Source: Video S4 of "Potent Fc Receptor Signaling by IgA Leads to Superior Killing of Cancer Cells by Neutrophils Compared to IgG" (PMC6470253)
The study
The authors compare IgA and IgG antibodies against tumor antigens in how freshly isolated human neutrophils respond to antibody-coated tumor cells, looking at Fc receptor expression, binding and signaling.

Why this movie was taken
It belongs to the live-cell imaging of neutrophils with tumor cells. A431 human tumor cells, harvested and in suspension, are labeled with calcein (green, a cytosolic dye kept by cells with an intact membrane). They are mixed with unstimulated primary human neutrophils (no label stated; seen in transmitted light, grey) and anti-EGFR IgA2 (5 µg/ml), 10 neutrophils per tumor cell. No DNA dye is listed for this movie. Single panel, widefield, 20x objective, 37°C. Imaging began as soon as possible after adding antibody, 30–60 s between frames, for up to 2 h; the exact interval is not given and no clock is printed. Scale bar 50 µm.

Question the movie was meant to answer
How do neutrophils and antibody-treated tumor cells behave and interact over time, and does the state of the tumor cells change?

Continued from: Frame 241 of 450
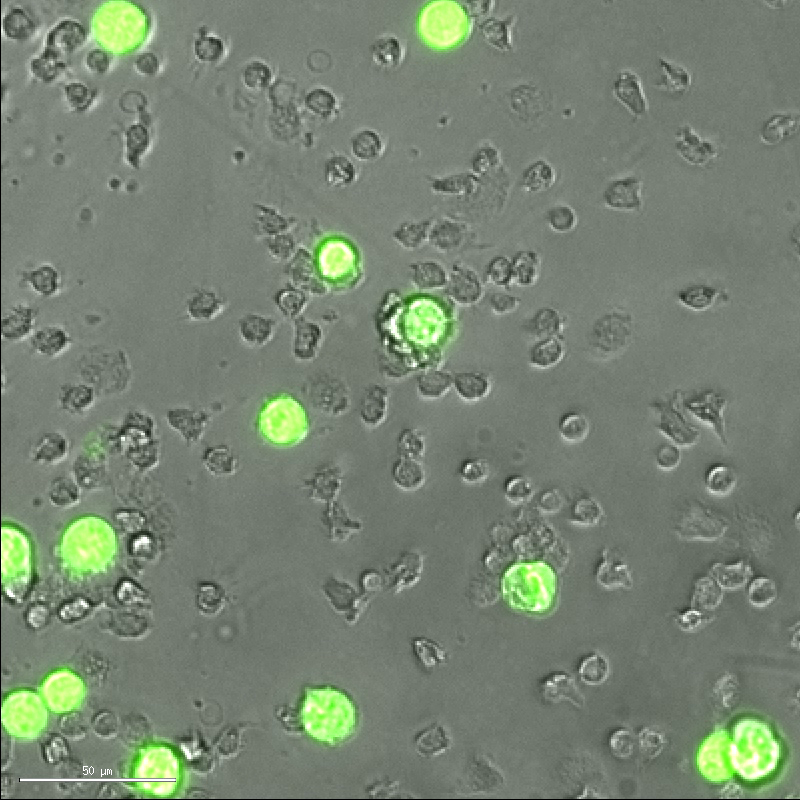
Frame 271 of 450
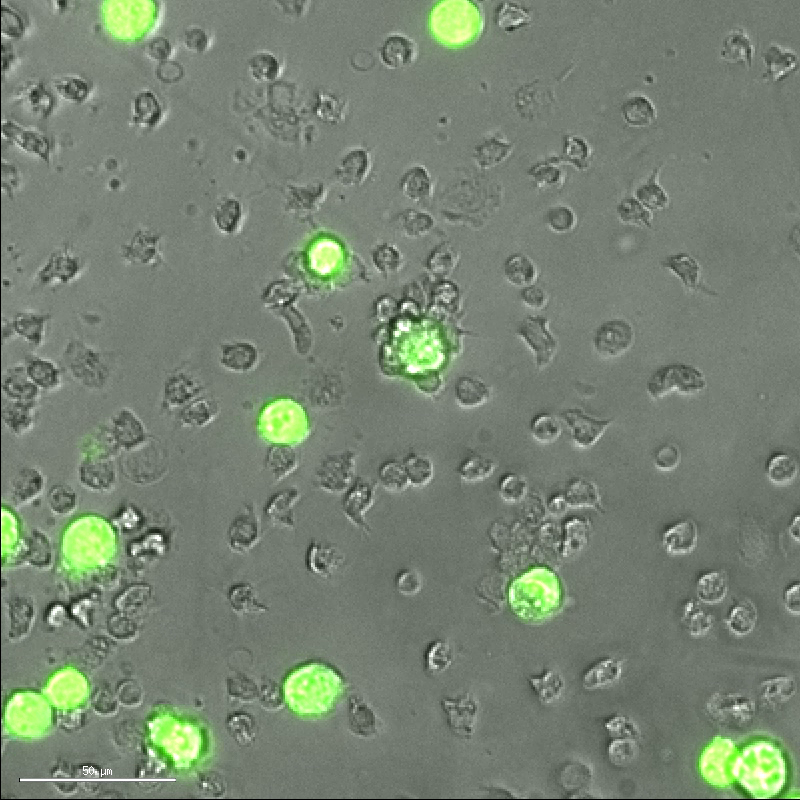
The neutrophils have re-wrapped the central target, and the pile on one flank has become a thick, uneven collar. Its calcein is now mottled and its edge ragged, so the smoothing I noted earlier did not last. Contractile pressing probably contributes, and trogocytosis could roughen the membrane, but neutrophils lying over the cell would also mask its calcein in patches.

A second, lower-left target near the field's edge changes from round to lobed and ragged as it moves about 11 µm inward beside neutrophils. In the left-hand group, the upper cell's calcein-filled fringe persists, which makes a brief bleb less likely; pulled membrane or early spreading remains possible. At the lone target, a neutrophil makes contact and then appears farther round the rim, probably by crawling.

Near the left cluster, a pale granular body again shows as a smooth, thin-rimmed disk. Similar disks appeared there around frames 151–181, so this is not a one-way swelling now; a neutrophil ghost, already emptied and shifting in shape or height, is a possible reading. The main tumor cells still retain calcein.

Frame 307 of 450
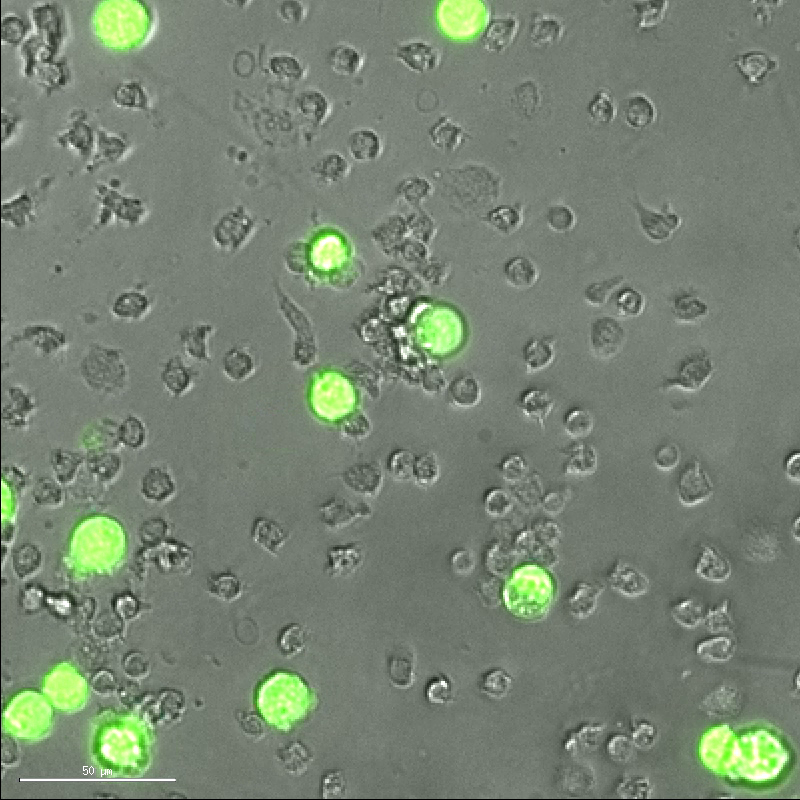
The neutrophils have slid off most of the central target and gathered on one flank, while the tumor cell has emerged round and shifted about 9 µm to the opposite side. Its calcein is even again, so the mottling I noted earlier came mostly from overlying or pressing neutrophils rather than lasting membrane damage. It shows no measurable dye loss as the neutrophils withdraw, although the saturated calcein display would hide a small leak.

The lone target stays nearly still for most of the interval, then moves about 17 µm between two successive images and ends with neutrophils against it. Neutrophil traction is likely, though a weakly attached cell could also roll. The lower-left target travels about 18 µm back outward and becomes rounder, but keeps a ragged rim beside neutrophils.

The left-hand cell's calcein-filled fringe persists, favoring stable projections over brief blebs. Beside the isolated target, the neutrophil mass loosens into rounder, more distinct cells. All main targets retain calcein.

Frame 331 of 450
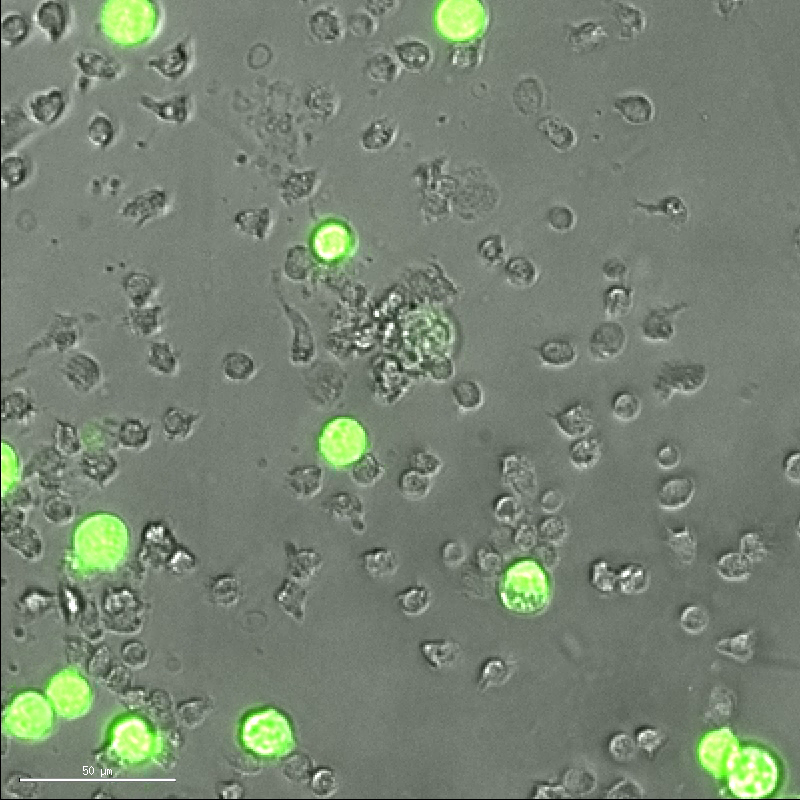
The neutrophils' hold on the central target now ends in the first convincing tumor-cell death. Its calcein is still bright and even at frame 319, turns patchy and much dimmer by 325, and is down to a faint residue at 331, including on the side facing away from the neutrophils. Neighbouring targets stay bright, so neither a missing channel nor neutrophil cover explains it: the membrane has probably become leaky. Those two steps between images span about 1–2 minutes at the stated interval, so failure is quick once it starts, though the saturated calcein display could hide a slight earlier leak.

The body stays about as wide but becomes granular, more like lytic death than shrinkage. Neutrophils remain packed on one flank throughout. In other work, neutrophils kill antibody-coated tumor cells lytically by tearing off membrane through Fc receptors and integrins (PMC9319280); that may be happening here after repeated gripping, although toxic neutrophil products could contribute. No clear calcein appears in the neutrophils.

Contact does not kill uniformly: the upper-cluster and isolated targets keep calcein beside neutrophils, and the lone target moves about 15 µm yet stays intact.

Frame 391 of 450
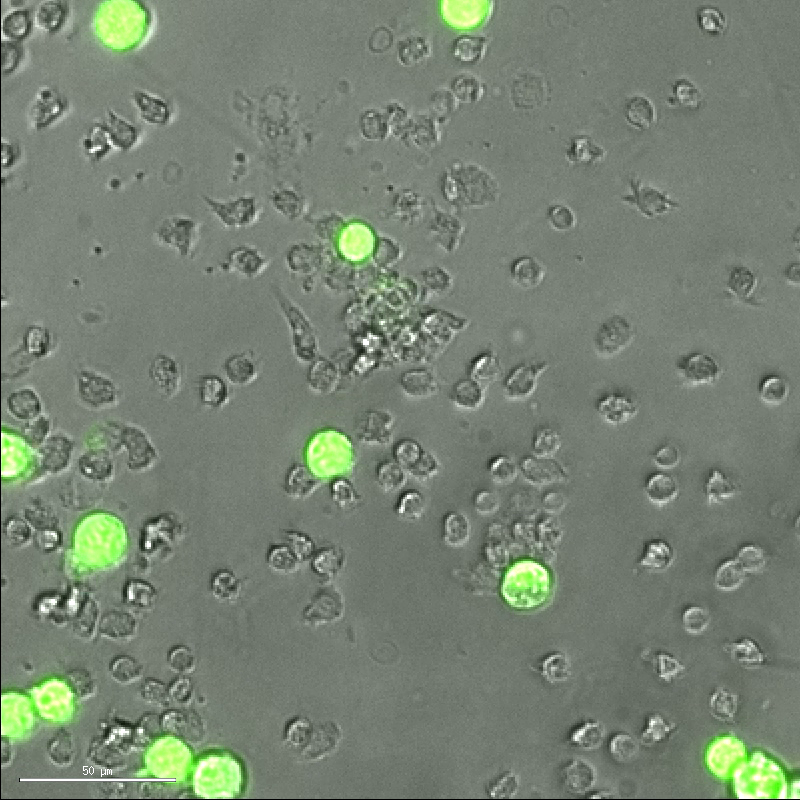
The neutrophils are now overrunning the dead central target. Its broad, granular body loses a recognizable outline in steps, while the neutrophils move from one flank to crowd over it, leaving faint calcein in small, ring-like patches among them. No bright calcein returns, which supports the earlier reading of membrane failure. The neutrophils are probably breaking up the corpse and may be engulfing pieces through FcαRI, but dye trapped beneath or between them would look the same.

The other main targets survive, so lysis has not spread even to the upper-cluster cell next to this mass, which shifts about 8 µm and stays round. The lower-left target remains ragged within its collar, then slides off the neutrophils and smooths out beside the lowest complete target, which itself has moved about 20 µm. Its raggedness was therefore largely reversible. The left-hand cell's calcein-filled fringe narrows into a blunt taper, more like pulled membrane than spreading, while the isolated target holds calcein beside its persistent neutrophil mass.

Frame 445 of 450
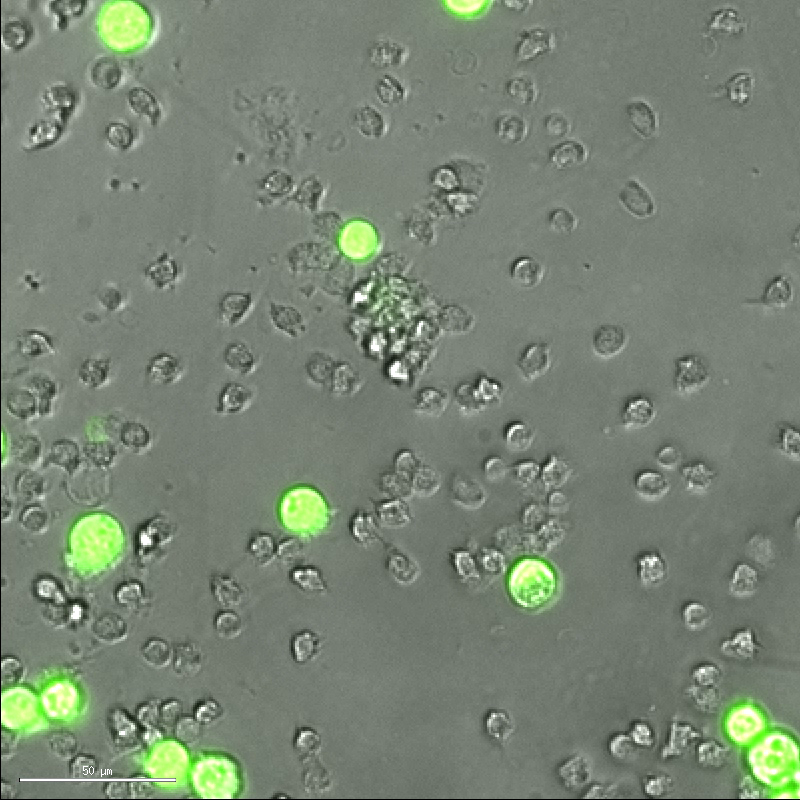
The neutrophils have drawn in around the dead central target. Their sprawling pile becomes a compact, refractile clump, with faint calcein scattered in specks through its middle instead of rings. Probably they are contracting around the corpse while fragmenting and engulfing it, but the specks could be residue lying between cells, so uptake is unproven.

Killing stays selective. The adjacent upper-cluster target remains round and calcein-bright, and the isolated target survives as its neutrophil mass loosens into an arc. The lone target moves about 20 µm in steps, with neutrophils repeatedly contacting its rim, so traction is likely, although passive rolling remains possible.

The left-hand cell keeps its calcein-filled projections, while its partner moves mostly out of view rather than visibly lysing. Just above that cell, a thin-rimmed, nearly empty body comes back into clear view. Such a body has appeared and blurred near there before, so it is probably the ghost of an already emptied neutrophil rather than one swelling now. Neutrophils also settle on a pale, calcein-free granular body near the upper cluster, possibly to clear it.

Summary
Anti-EGFR IgA2 bridges EGFR on A431 cells to FcαRI on neutrophils. Known FcαRI signaling drives adhesion, degranulation and LTB4-mediated recruitment (PMC5659136). Times are frame numbers because no clock is shown. Each acquired image is held for six frames, so the file contains 75 time points, about 37–75 minutes at the stated 30–60 s, well within 2 h.

Neutrophils were already attached to most targets at frame 1. They crawled, spread, formed collars and indented targets, but many grips and deformations reversed. Calcein vanished everywhere at frame 61 and returned by 67, so that was a missing channel, not lysis. Targets were displaced throughout: one moved about 20 µm between frames 37 and 55, the isolated target about 12 µm by 109, and several moved 10–20 µm from 145 on, probably under neutrophil traction while debris on the substrate stayed fixed. Neutrophils repeatedly re-wrapped the central target, which looked mottled at 271 but emerged round and bright at 307. It was still bright at 319, then lost nearly all calcein by 331. Neutrophils overran its body by 391 and had drawn into a compact clump by 445. The other main targets kept calcein while they remained in view.

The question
The movie answers this partly. Neutrophils bind antibody-treated tumor cells early, repeatedly grip and release them, deform and probably move them, and gather persistently on a few (frames 1, 55, 145, 271). Tumor cell state does change, but selectively: the central target loses its calcein within two image intervals (frames 319–331) while neighbours stay bright, most consistent with membrane failure, and its remains lie within a neutrophil clump at 445. The adjacent upper-cluster target and the isolated target survive despite prolonged contact. Trogocytosis and engulfment were not resolved, and the saturated calcein display would hide small leaks. With no control in this movie and one clear death, it cannot show that IgA2 caused the binding or killing, or give a killing rate.

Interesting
1. The central target shows no measurable dye loss until frame 319, then fails within about 1–2 minutes. In the companion movie of the same experiment, a neutrophil-clustered target likewise goes from bright to faint between two successive images. This suggests abrupt membrane rupture rather than slow leakage. Confidence is moderate, since the display is saturated and only one such event was followed in each movie. Unsaturated, faster calcein imaging with an impermeant DNA dye would test it.

2. The central target dies after repeated wrapping, while the isolated target survives persistent one-sided contact. Tumor cells can resist this kind of neutrophil killing by membrane repair (PMC9319280), so death may require damage that outpaces repair, or may reflect differences in EGFR or antibody density. The contrast is clear, but its cause is uncertain with one death. Labeled antibody, calcium imaging and contact tracking across many cells could separate these explanations. The small upper-cluster target, which also survives, was probably small from the start, because its width relative to the nearby lone target changes little.

3. Near the left cluster, a pale body alternates between granular and smooth, thin-rimmed forms (frames 151–181, 253–277, 295–301 and from about 409). These may be emptied neutrophil ghosts, possibly after lytic death or NET release, but whether they are one body and when it formed are unclear. Confidence is low to moderate for a ghost and low for NETs. An impermeant DNA dye, elastase staining and PAD4 or NADPH-oxidase inhibitors would help.

